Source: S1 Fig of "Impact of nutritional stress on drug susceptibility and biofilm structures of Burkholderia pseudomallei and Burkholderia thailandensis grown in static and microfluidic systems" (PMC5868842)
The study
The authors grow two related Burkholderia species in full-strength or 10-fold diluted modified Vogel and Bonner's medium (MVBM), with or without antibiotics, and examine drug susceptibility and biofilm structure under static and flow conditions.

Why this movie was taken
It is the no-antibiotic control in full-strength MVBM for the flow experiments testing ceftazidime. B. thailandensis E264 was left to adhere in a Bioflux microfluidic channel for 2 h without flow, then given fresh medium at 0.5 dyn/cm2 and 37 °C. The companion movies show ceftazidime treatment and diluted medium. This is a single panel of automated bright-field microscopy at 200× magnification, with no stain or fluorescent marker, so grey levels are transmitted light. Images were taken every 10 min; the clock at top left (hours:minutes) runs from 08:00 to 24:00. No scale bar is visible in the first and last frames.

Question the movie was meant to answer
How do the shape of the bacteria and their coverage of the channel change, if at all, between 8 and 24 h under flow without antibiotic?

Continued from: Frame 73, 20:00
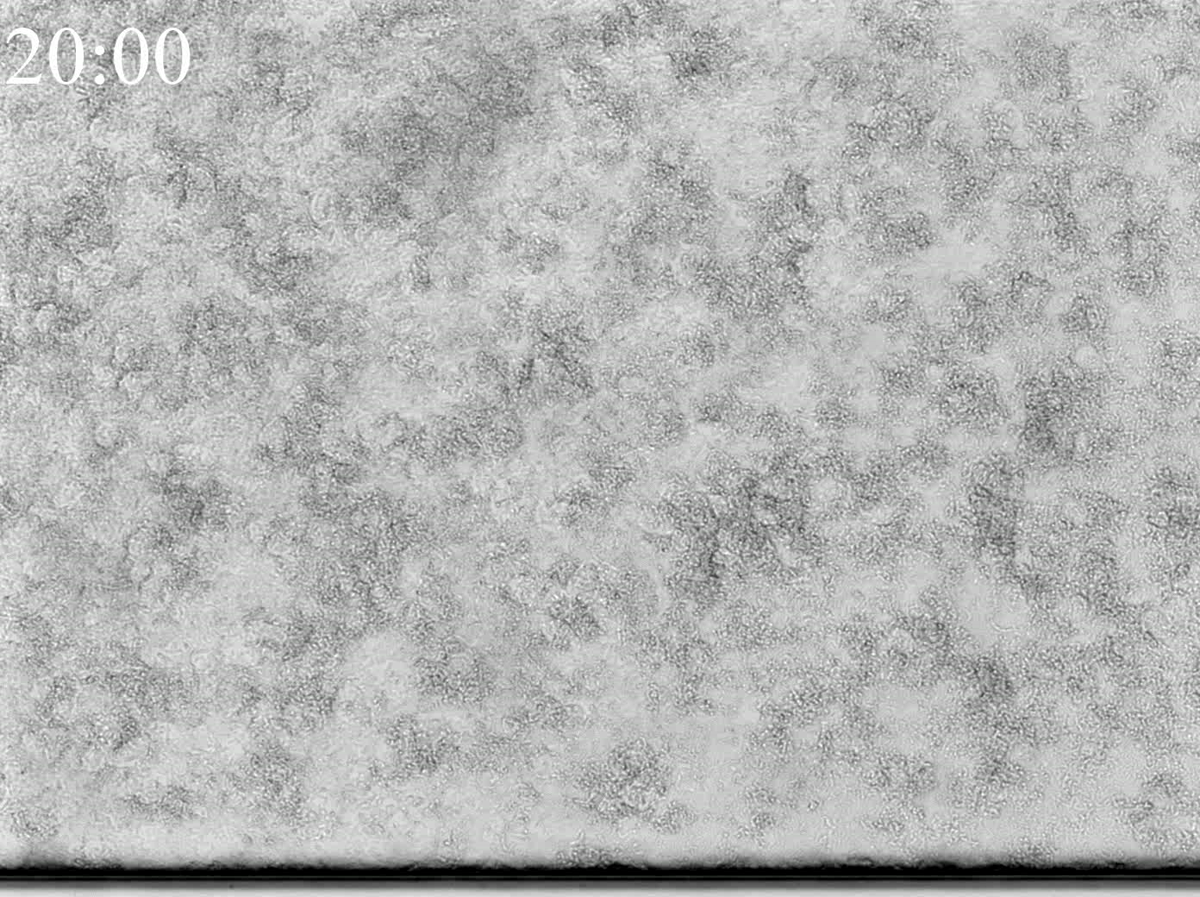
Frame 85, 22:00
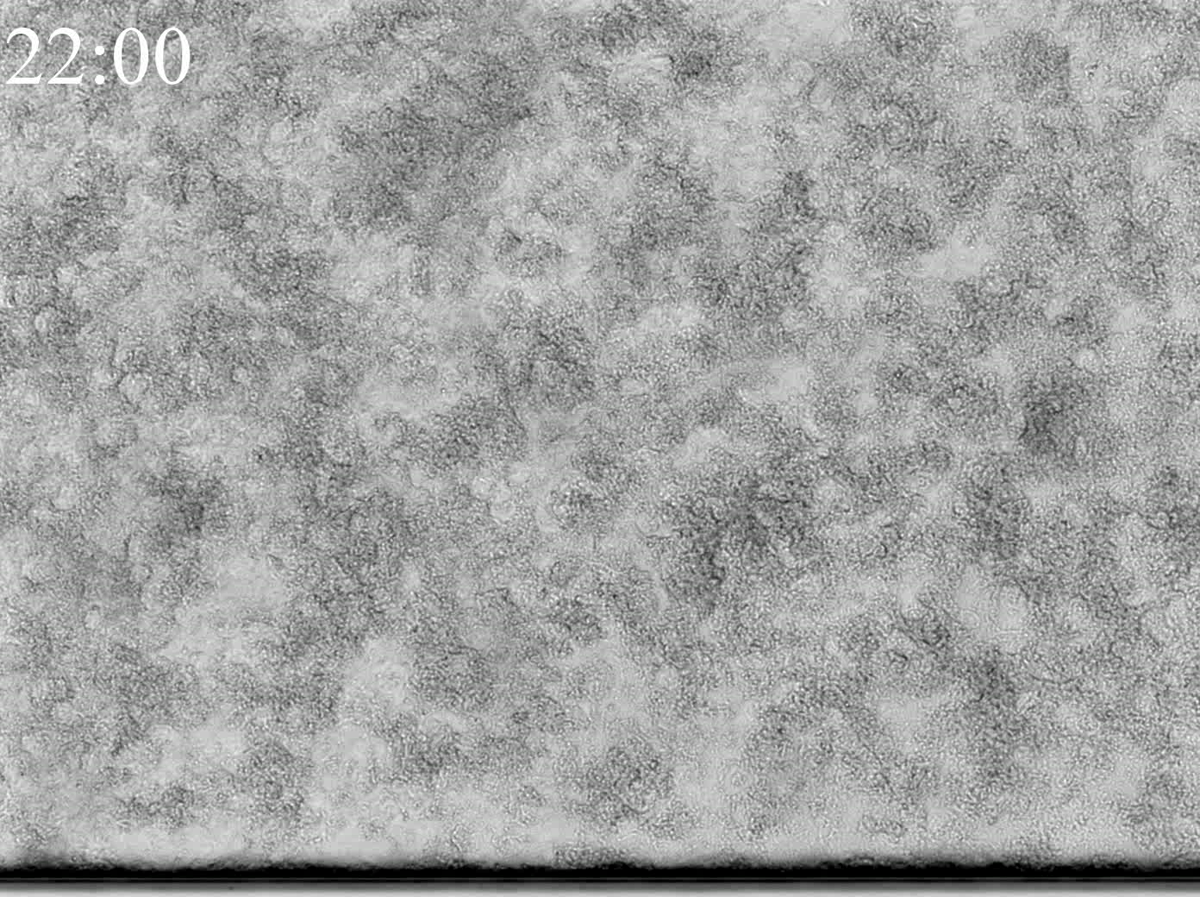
The biofilm is closing from a branching network into a nearly continuous, uneven layer, as growth and retention still outpace removal by flow. Between 20:00 and 22:00 the masses darken and broaden gradually, and bridges of granular, rounded cells thicken until many neighbours lose their separate outlines. The larger masses stay in place, so division with daughters held locally, probably by matrix, remains the best explanation, with some recruitment from the flow possible.

Smooth pockets narrow from their edges, but faint granules also appear inside several of them. This suggests that at least some contained low-lying cells now rising into focus, rather than being open channels, although a small focus shift could do the same. Other pockets remain, including beside the wall, so growth is still patchy. In other biofilms, cells deep in thick regions slow as oxygen and nutrients run short, but bright field cannot show that here.

No clump or sheet visibly breaks away. One thin, curved dark thread, at least five rod lengths long, becomes distinct in a paler area toward the wall. It may be a filament, an unseparated chain or a crease in the layer. It stands out as an exception, and crowding still prevents a reliable count of filaments.

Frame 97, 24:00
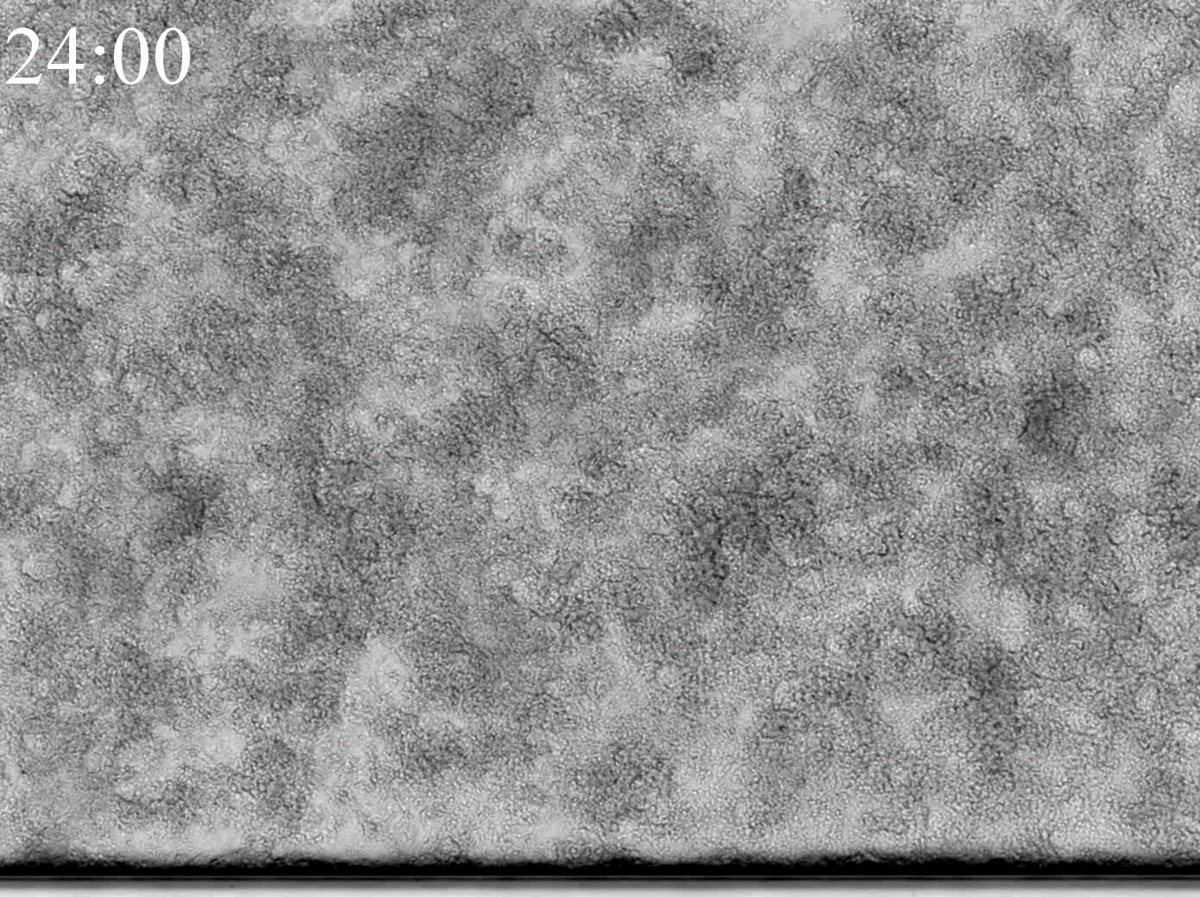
The biofilm is thickening more than it is spreading: cells still accumulate faster than flow removes them, but little open ground remains to colonise. The layer darkens gradually, by about a further tenth, from 22:00 to 24:00 while its masses keep nearly the same layout, so retained daughters probably add to existing stacks. The clear area beyond the wall does not dim over the same period, so the darkening belongs to the biofilm. Bright field still cannot show whether growth has slowed.

Fine granules fill more of the smooth pockets, including beside the wall, strengthening the view that many held low-lying cells rather than open channels. A few pale pockets persist. The darkest masses gain short, dark, winding lines between granules. These are probably creases or boundaries in packed, uneven cells, but filaments cannot be excluded; the long thread toward the wall is still in place.

No clump breaks away. Over 8–24 h without ceftazidime, coverage rose to about 10:30, fell until about 13:00, then recovered through fixed, merging microcolonies. Cells were mostly short rods while they could be resolved, with rare long threads; the final layer is too crowded to judge division.

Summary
*Burkholderia thailandensis* builds a biofilm when attached rods divide, and perhaps recruit cells, faster than flow removes them. At 08:00 a sparse single layer of short rods covered the channel floor. By 10:00 its clusters had merged into a lace-like layer, and by 10:20–10:30 into an almost continuous mat. From about 10:50 net loss reopened gaps, without visible peeling sheets, and this lasted until about 13:00; the margin beside the wall filled until about 11:20 before it too thinned. Compact microcolonies then appeared, largely where cells had stayed densest through the thinning. They became probable mounds by 16:00, fused by 18:00, formed a branching network by 20:00 and a nearly continuous, uneven layer by 22:00–24:00. Most masses stayed in place while darkening and widening, so daughters were probably retained locally, perhaps by secreted matrix. That matrix, like arrivals from the flow, cannot be seen in unstained bright field. From 18:00 to 24:00 the layer dimmed by more than a quarter while the clear area beyond the wall stayed about as bright, so the darkening fits stacked cells scattering light, though it does not give a thickness.

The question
The movie answers the coverage part fairly clearly and the shape part only partly. Coverage was not steady: gaps a rod length wide fell from about half the floor away from the wall at 08:00 to about 5% at 10:30, rose to about 40% at 12:30–13:00, then shrank again until the field was almost filled at 24:00 (compare 08:00, 10:30, 12:00, 13:00, 16:00, 20:00 and 24:00). Focus changes and stacking prevent exact values after about 15:00. Cells stayed mostly short rods or short chains, with no change in typical length, while resolvable. A few long threads were exceptions; one lengthened by about half between 13:00 and 14:00. Later granular outlines could be short rods or rods on end, and crowding hides most lengths. Widespread filamentation was therefore absent early but cannot be excluded late. In the ceftazidime companion the rods become a mesh of long filaments by about 12:00, which this bright-field view shows plainly, so their general absence here at that time is meaningful.

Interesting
1. The nearly complete mat thinned from about 10:50 to 13:00 before microcolonies rose. The ceftazidime companion also opened gaps between about 11:00 and 12:30, while the much sparser diluted-medium companion kept gaining cells. This could be active dispersal at high density, weak anchoring of daughters or a flow disturbance shared by channels. I am confident of the loss, not its cause. Replicate channels with logged flow, effluent counts and a cyclic-di-GMP reporter would separate these.

2. The microcolony layout was already present at 12:00 but not in the full mat at 10:40, so anchoring during the thinning may decide where mounds form. I am fairly sure of the positions and unsure of the mechanism. Mixing two fluorescent strains would show whether mounds are clonal, and matrix stains or exopolysaccharide mutants would test retention.

3. The margin beside the wall filled mostly between 10:20 and 11:00, perhaps too fast for local division alone and while the open channel was starting to empty. Cells may have crawled in or resettled from the flow, where shear should be lower; in the diluted-medium companion, isolated cells do appear on bare floor. I am sure of the filling and unsure of the source. Imaging every few seconds, with motility mutants or labelled cells added upstream, would test this.

4. Rare threads grew without visibly dividing in this drug-free channel. They may be filaments or unseparated chains; a membrane or DNA stain would show whether septa had formed.

